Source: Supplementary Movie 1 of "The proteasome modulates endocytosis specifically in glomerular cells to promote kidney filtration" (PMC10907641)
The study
The authors ask what the proteasome does in the cell types of the kidney filter, using human, pig, mouse and Drosophila material, with genetic removal of a proteasome subunit or chemical inhibitors. Part of the work tests uptake of material from the cell surface by podocytes, the epithelial cells of the filter.

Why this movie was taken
It is the vehicle control for live imaging of cultured, differentiated immortalised human podocytes. Cells were preincubated with DMSO for 6 h; the companion movie shows cells given the proteasome inhibitor epoxomicin. Rhodamine-wheat germ agglutinin (WGA, red), which binds glycoproteins of the plasma membrane, was added to the medium at 0 min. Single red channel, one panel; spinning disc microscope, 100x objective, 37°C. Z-stacks were recorded every 2.5 min for 50 min, which fits the 21 frames. Whether a single plane or a projection is shown is not stated. No clock or scale bar is seen in the two frames supplied.

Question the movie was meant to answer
How are the WGA label and the plasma membrane distributed over 50 min in a podocyte without proteasome inhibitor, and do they change?

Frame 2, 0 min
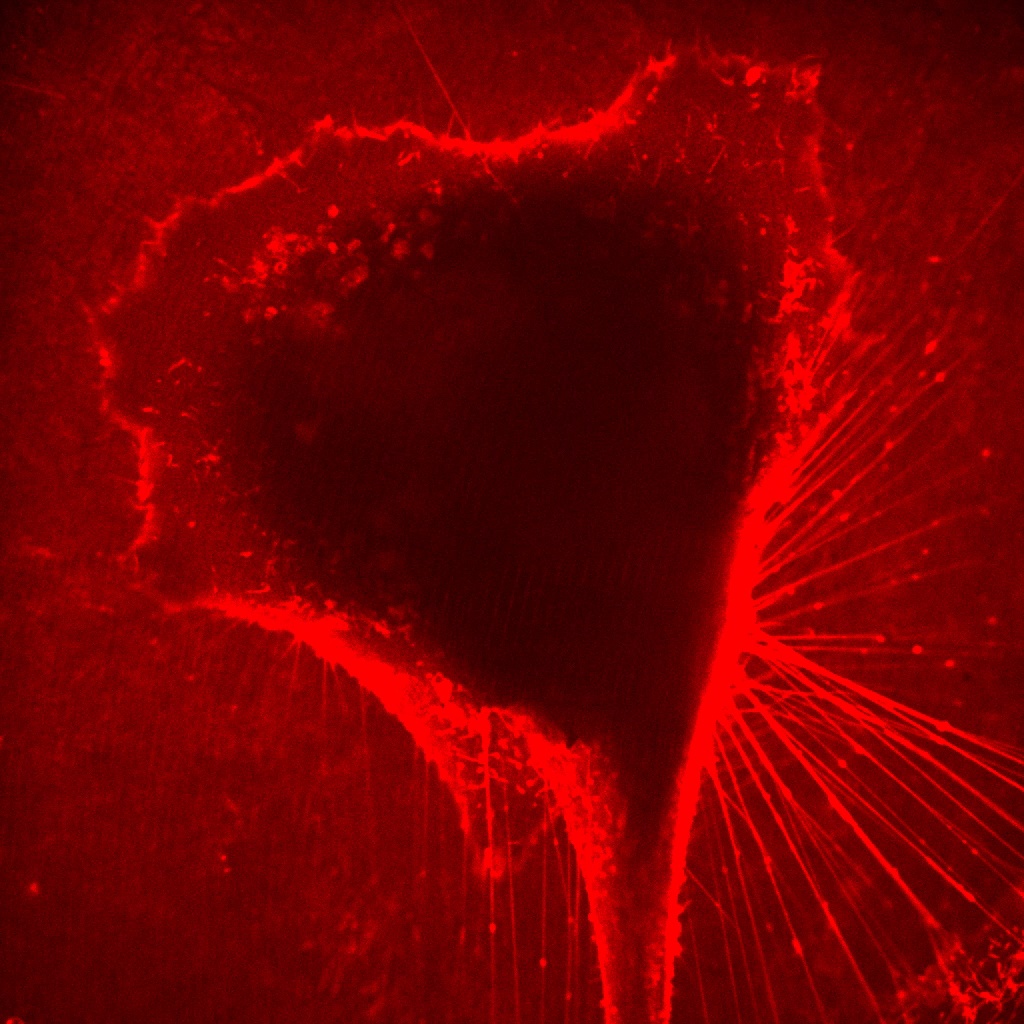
A cultured human podocyte is meeting WGA for the first time, and the lectin has already marked its surface while the thick cell body remains largely unlabelled. In the kidney, podocytes cover the filter with interlocking foot processes and a sialic acid-rich glycocalyx. WGA binds sialic acid and N-acetylglucosamine, so it tags surface glycoproteins and can follow them if they are endocytosed, then recycled or sent to lysosomes. With DMSO only, the proteasome should be working, so this cell sets the baseline for membrane turnover.

The cell is polarised: a thin, broad lamella with a ruffled, strongly labelled margin lies opposite a tapering stalk. Label is densest along the concave flanks, probably because steep or folded membrane stacks up there. Straight, beaded fibres fan out from these flanks, probably retraction fibres left attached as the edge withdrew, though one frame cannot exclude filopodia. Short surface projections, probably microvilli or small ruffles, stud the web beside the stalk.

Ring-like and punctate structures already cluster at the inner lamella. They may be early endosomes or macropinosomes, but surface folds could look similar. Diffuse signal outside the cell probably combines free lectin and lectin bound to the substrate. Growing numbers of puncta moving into the dark cell body would support uptake.

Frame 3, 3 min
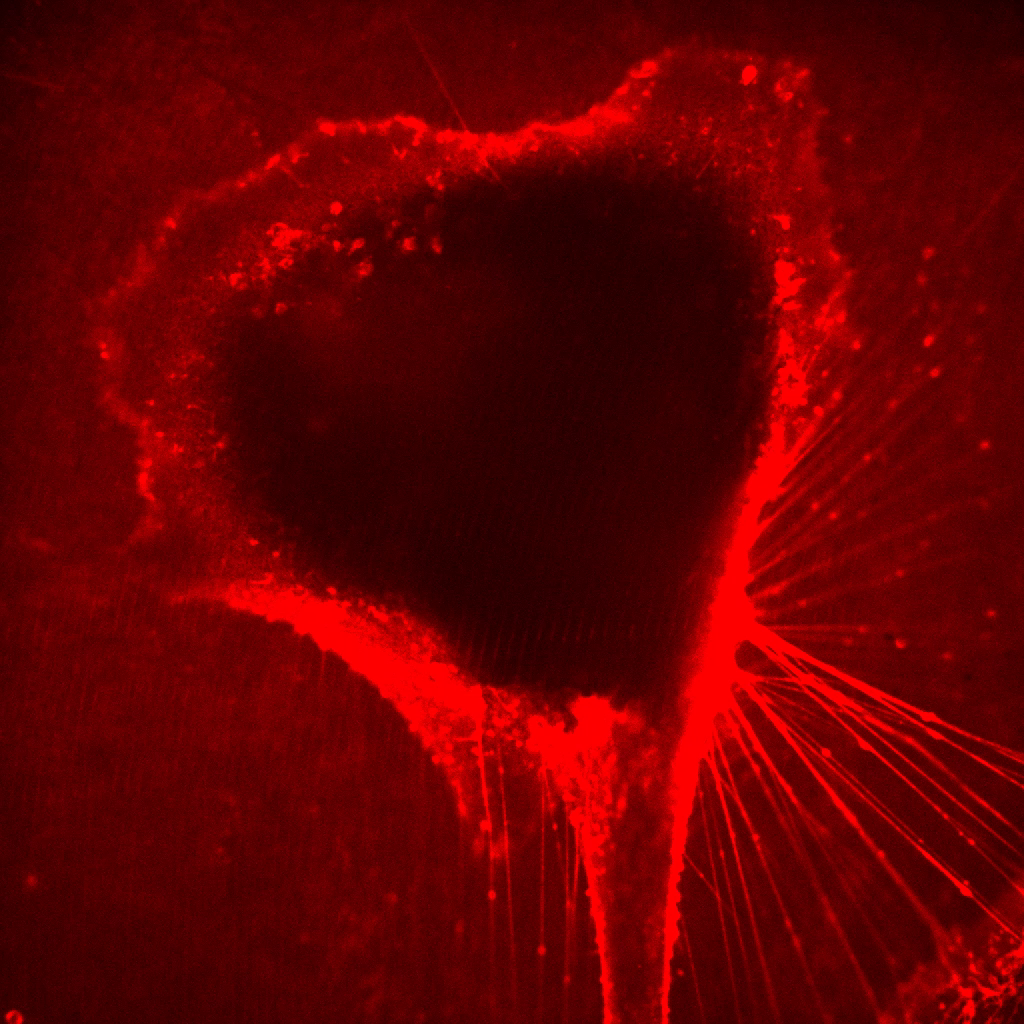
The podocyte holds its polarised shape while WGA-labelled membrane becomes denser along both concave flanks and where the stalk meets the body. There the separate short projections seen earlier now merge into a thick band and a compact clump. Continued lectin binding and local membrane folding could both contribute. However, the lamellar margin and many side fibres have softened at the same time, so a slightly higher focal plane probably explains part of the change, and the weaker margin should not be read as lost surface label or retraction.

At the inner lamella, the vesicle-like structures stay clustered, and several look brighter and more compact, with a few still ring-shaped. Early endosomes or macropinosomes filling with labelled glycoproteins would look like this, but so would refocused surface folds. The cell body remains dark, so there is no clear sign yet of label moving deep inside.

Most fibres keep their lines and spacing, which fits anchored retraction fibres better than searching filopodia.

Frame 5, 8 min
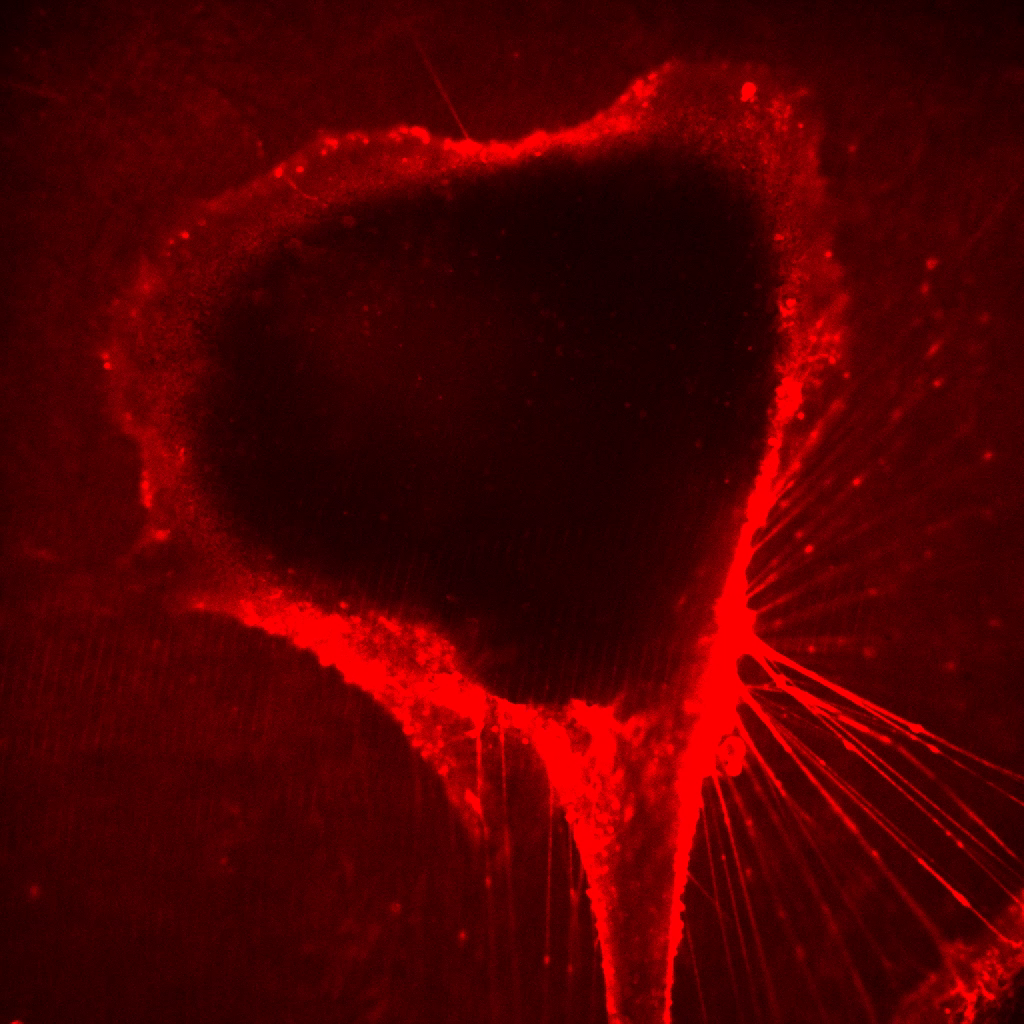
The podocyte keeps WGA-labelled glycoproteins mainly at its surface, and faint, fine puncta now appear across the dark cell body, from a handful in its central part at 3 min to about 25 by 8 min. These are probably the first small endosomes carrying labelled membrane inward, though membrane spots on the top or bottom surface would look alike.

The vesicle-like cluster at the inner lamella fades by 5 min and is almost gone by 8 min, leaving smoother, finely grained membrane. This weakens the idea that label was steadily building up in endosomes there. Folds may have flattened or vesicles moved away. A focal shift is less convincing here than at 3 min, because most of the side fibres now keep their fine contrast. The diffuse signal outside the cell has dropped by about 40% since 0 min, probably from bleaching or loss of free lectin, so dimming alone does not report loss from the surface.

Both flanks stay densely labelled, and granular membrane now fills more of the web beside the stalk. A ring-shaped structure emerges against the flank near the stalk, perhaps a bleb or a shed vesicle. The outline is otherwise stable, with no clear retraction or spreading.

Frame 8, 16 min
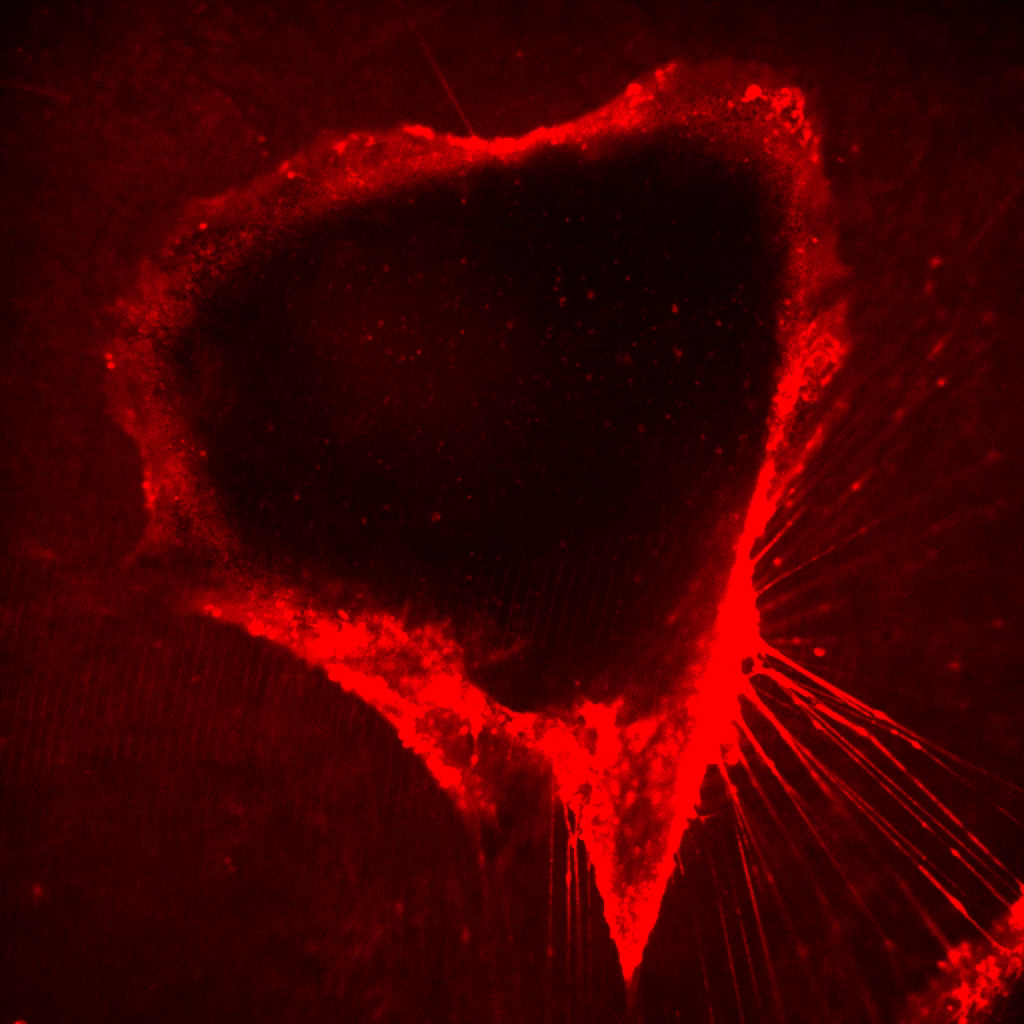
The podocyte pulls in its stalk, which now behaves like the tail of a migrating cell. The stalk still ran out of view at 13 min, but by 16 min it ends in a pointed, densely labelled tip. Such a sudden withdrawal probably means that distal adhesions gave way under actomyosin tension, though the far stalk lifting out of focus cannot be excluded. Several parallel fibres now stand out along one side of the narrowed stalk, probably retraction fibres still attached to the substrate. The opposite lamella has not clearly advanced, so this is rear retraction without visible forward movement.

The ring-shaped structure beside the stalk becomes a solid bulge by 11–13 min, then shrinks, which favours a bleb or fold over a shed vesicle.

Puncta in the cell body increase at every step, from about 25 to about 80 in its central part, and become brighter. Hardly any keeps its place from one frame to the next, whereas many spots on the substrate do. A steady rise of small, mobile bodies fits endosomes accumulating WGA-labelled glycoproteins better than fixed surface spots coming into focus, although spots moving within the surface membrane remain possible. In fibroblasts given WGA, internalised lectin collects in early endosomes (PMC11430300).

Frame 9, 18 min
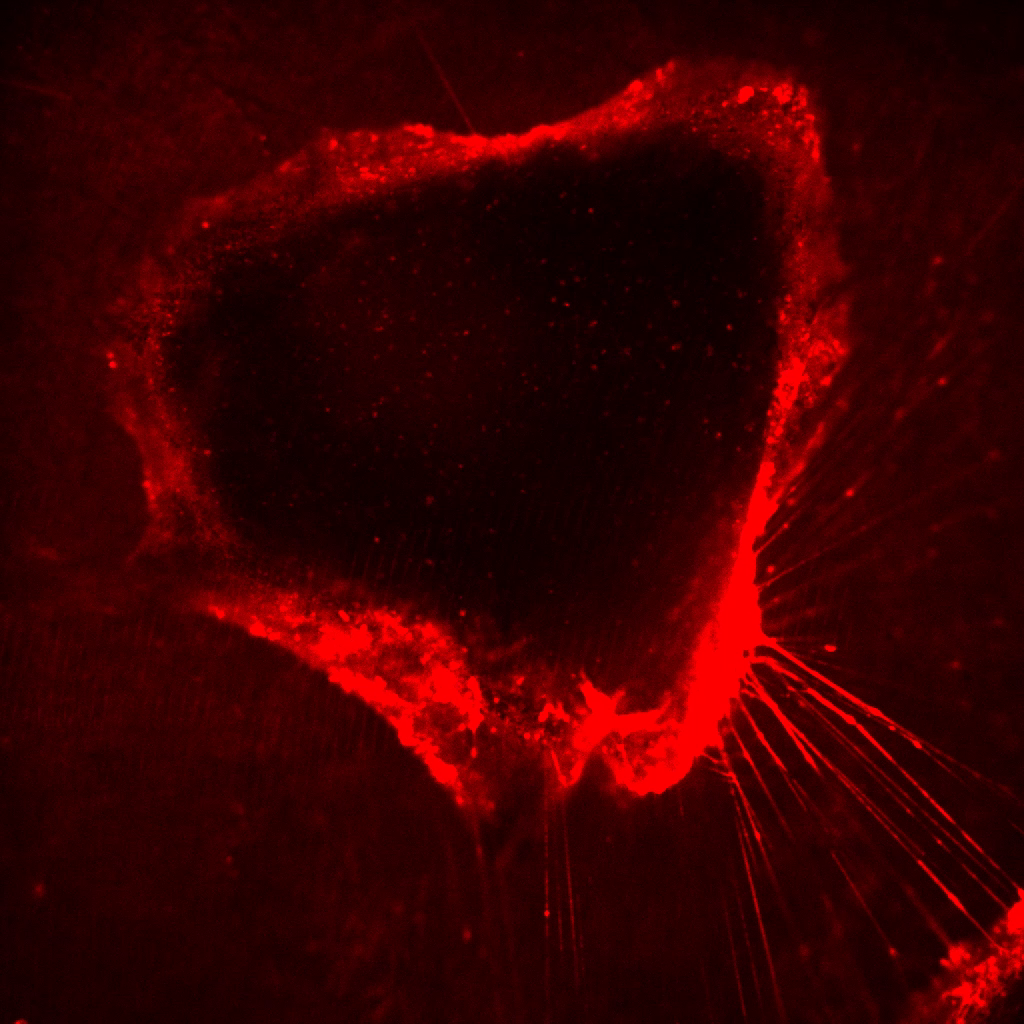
The podocyte completes a fast tail retraction: within one interval the pointed stalk loses roughly two thirds of its remaining length and becomes a blunt, rounded stump. Neighbouring retraction fibres stay sharp and the opposite flank keeps its outline, so focal drift is now an unlikely explanation. Actomyosin tension probably recoiled the stalk once its tip adhesions failed.

Surface membrane does not disappear as quickly as the stalk shortens. WGA-labelled glycoproteins gather in the stump and in thick, branching folds at its base, so this brightness probably reflects compaction more than new lectin binding. The web towards the opposite flank thins and breaks into scattered puncta, which could be vesicles or small surface folds.

Side fibres still hold their lines, with a few long ones left beyond the smaller pointed remnant beside the stump. The lamella opposite still does not advance, though its inner part gains some bright spots. Cell-body puncta rise only slightly in number, but almost all have changed position since 16 min, so mobile vesicles that have taken up label remain the likeliest reading, without a marker to prove it.

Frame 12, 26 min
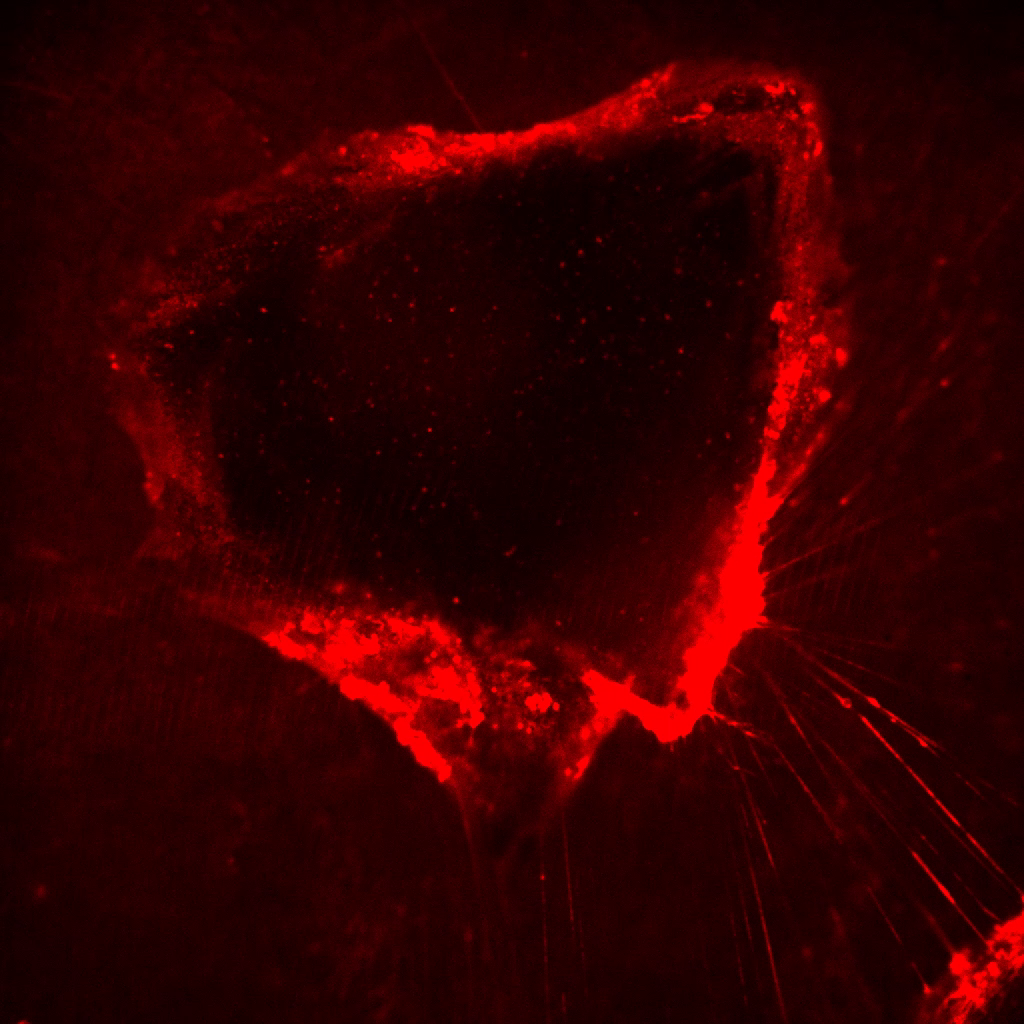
The podocyte's tail retraction is running down: the stump shortens most by 21 min, then barely moves by 26 min, while its lobe collapses into a narrow, dense wedge. This slowing fits released tension reaching a new balance with the remaining adhesions. The surface is still being folded, so brightness here remains a poor measure of lectin binding.

The retraction fibres lose their thick roots and become dim or interrupted near the cell, while outer stretches stay bright on the same lines. They are probably thinning as membrane drains or breaks, though roots leaving the focal plane would look similar. Between stump and opposite flank, a compact cluster persists from 21 min, perhaps endosomes or leftover folds.

Elsewhere, label becomes patchier: rounded bodies appear along the fibre-bearing flank, dark gaps open at the lamellar corner beyond it, and part of the lamella thins beside a brighter patch. Local membrane remodelling is likely. Cell-body puncta stop increasing but keep changing position, as if uptake were now balanced by recycling, fusion or fading of the label; the movie cannot separate these.

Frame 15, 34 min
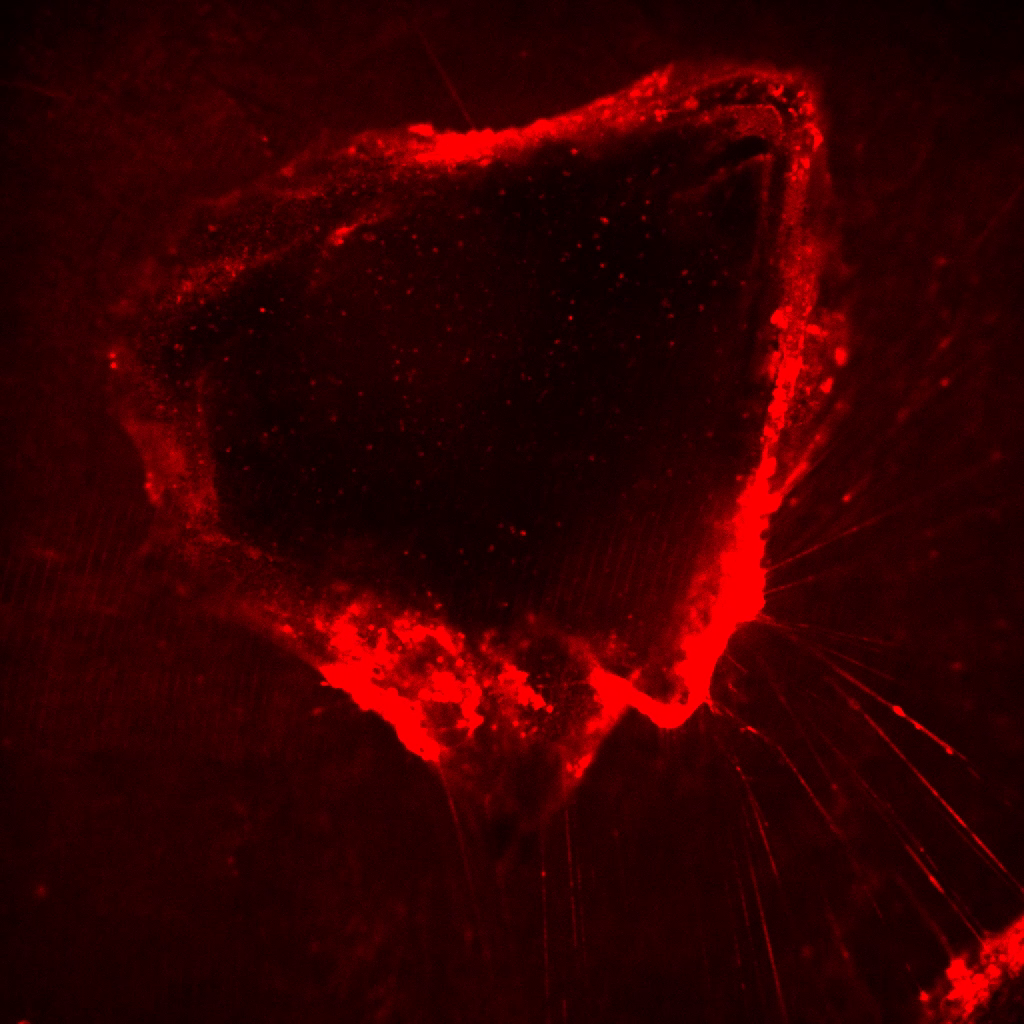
The podocyte's tail retraction has essentially ended: the stump barely changes, so contractile tension and the remaining adhesions are probably near balance. Remodelling now shows most on the opposite flank, where WGA-labelled membrane withdraws from the end nearest the lamella and forms a thicker, shorter band; the label there has roughly halved by 29 min and most of it is gone by 34 min. The middle of the flank's edge hardly moves while its lower tip recedes slowly and steadily, so local folding or inward flow of membrane, with weak contraction, is more likely than a second recoil. The compact cluster beside it loosens into an elongated, granular strand joining the web, which fits folds being rearranged, though clustered endosomes remain possible.

At the lamellar corner, the dark gaps merge into a curved band beside a labelled inner sheet, probably separated folds or a ruffle. Fibres mostly keep their lines, while bright beads on one lie farther from the cell, suggesting membrane shifting along it.

Cell-body puncta hold a steady number, with no increase near the lamellar corner and no obvious gathering in one place. They keep moving, but surface redistribution remains the larger visible change.

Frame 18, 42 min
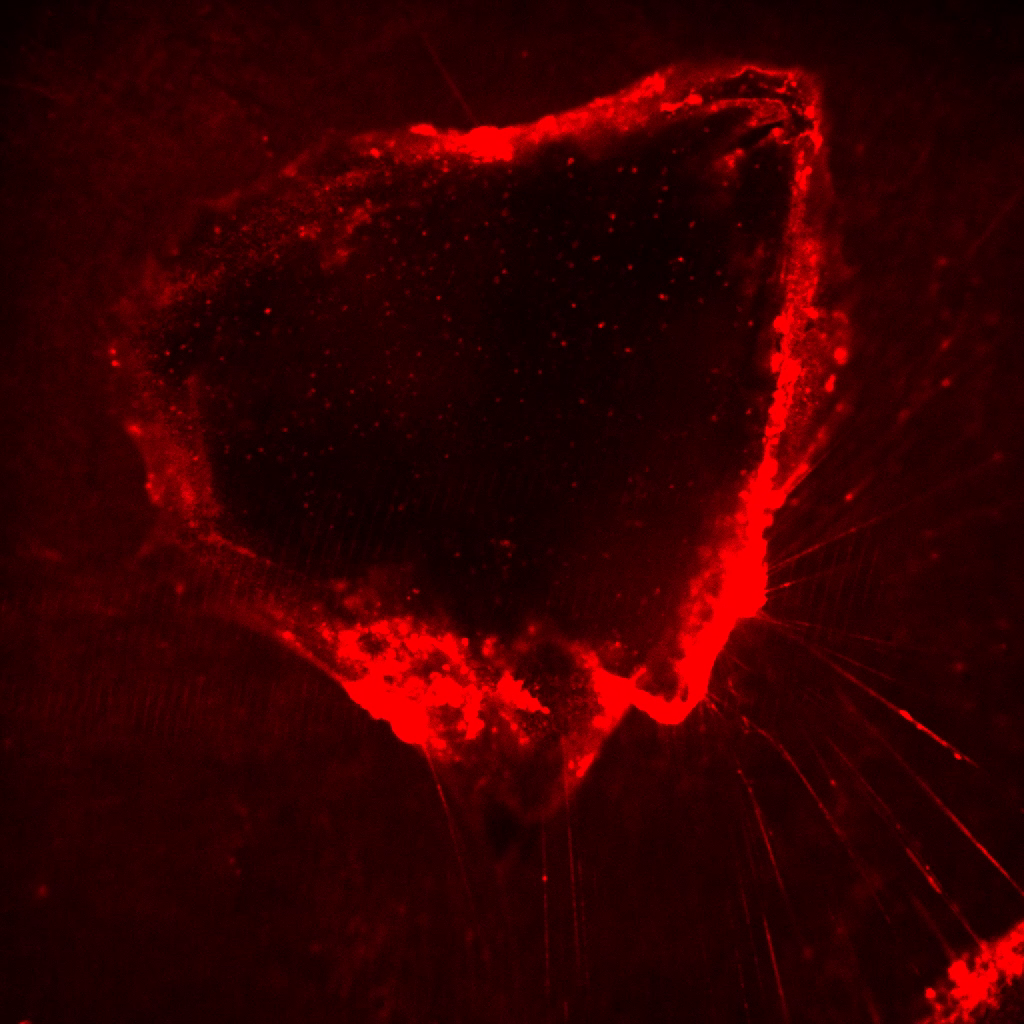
The podocyte stays near mechanical balance at its spent tail but slowly draws in the opposite flank. That flank's lamella-side tooth withdraws by 37 min; then its edge smooths and its lower tip shortens and rounds, leaving a brighter fibre trailing from it. This suggests weak, continuing contractile tension rather than abrupt adhesion failure.

At the lamellar corner, the curved dark band narrows and the smooth inner sheet breaks into several thin, labelled ridges. Surface membrane is probably buckling into folds as the sheet draws toward the margin. Along the lamella, the compact inner patch loosens into granules while the dense margin persists, without clear forward spreading.

Cell-body puncta near the lamellar corner become fewer but brighter by 42 min, while those elsewhere hardly change in brightness. A change confined to one region fits labelled vesicles fusing or clustering better than sharper focus. The puncta remain scattered and mobile, and most detectable WGA-labelled glycoprotein still appears peripheral. The nucleus is unmarked, so perinuclear gathering cannot be judged.

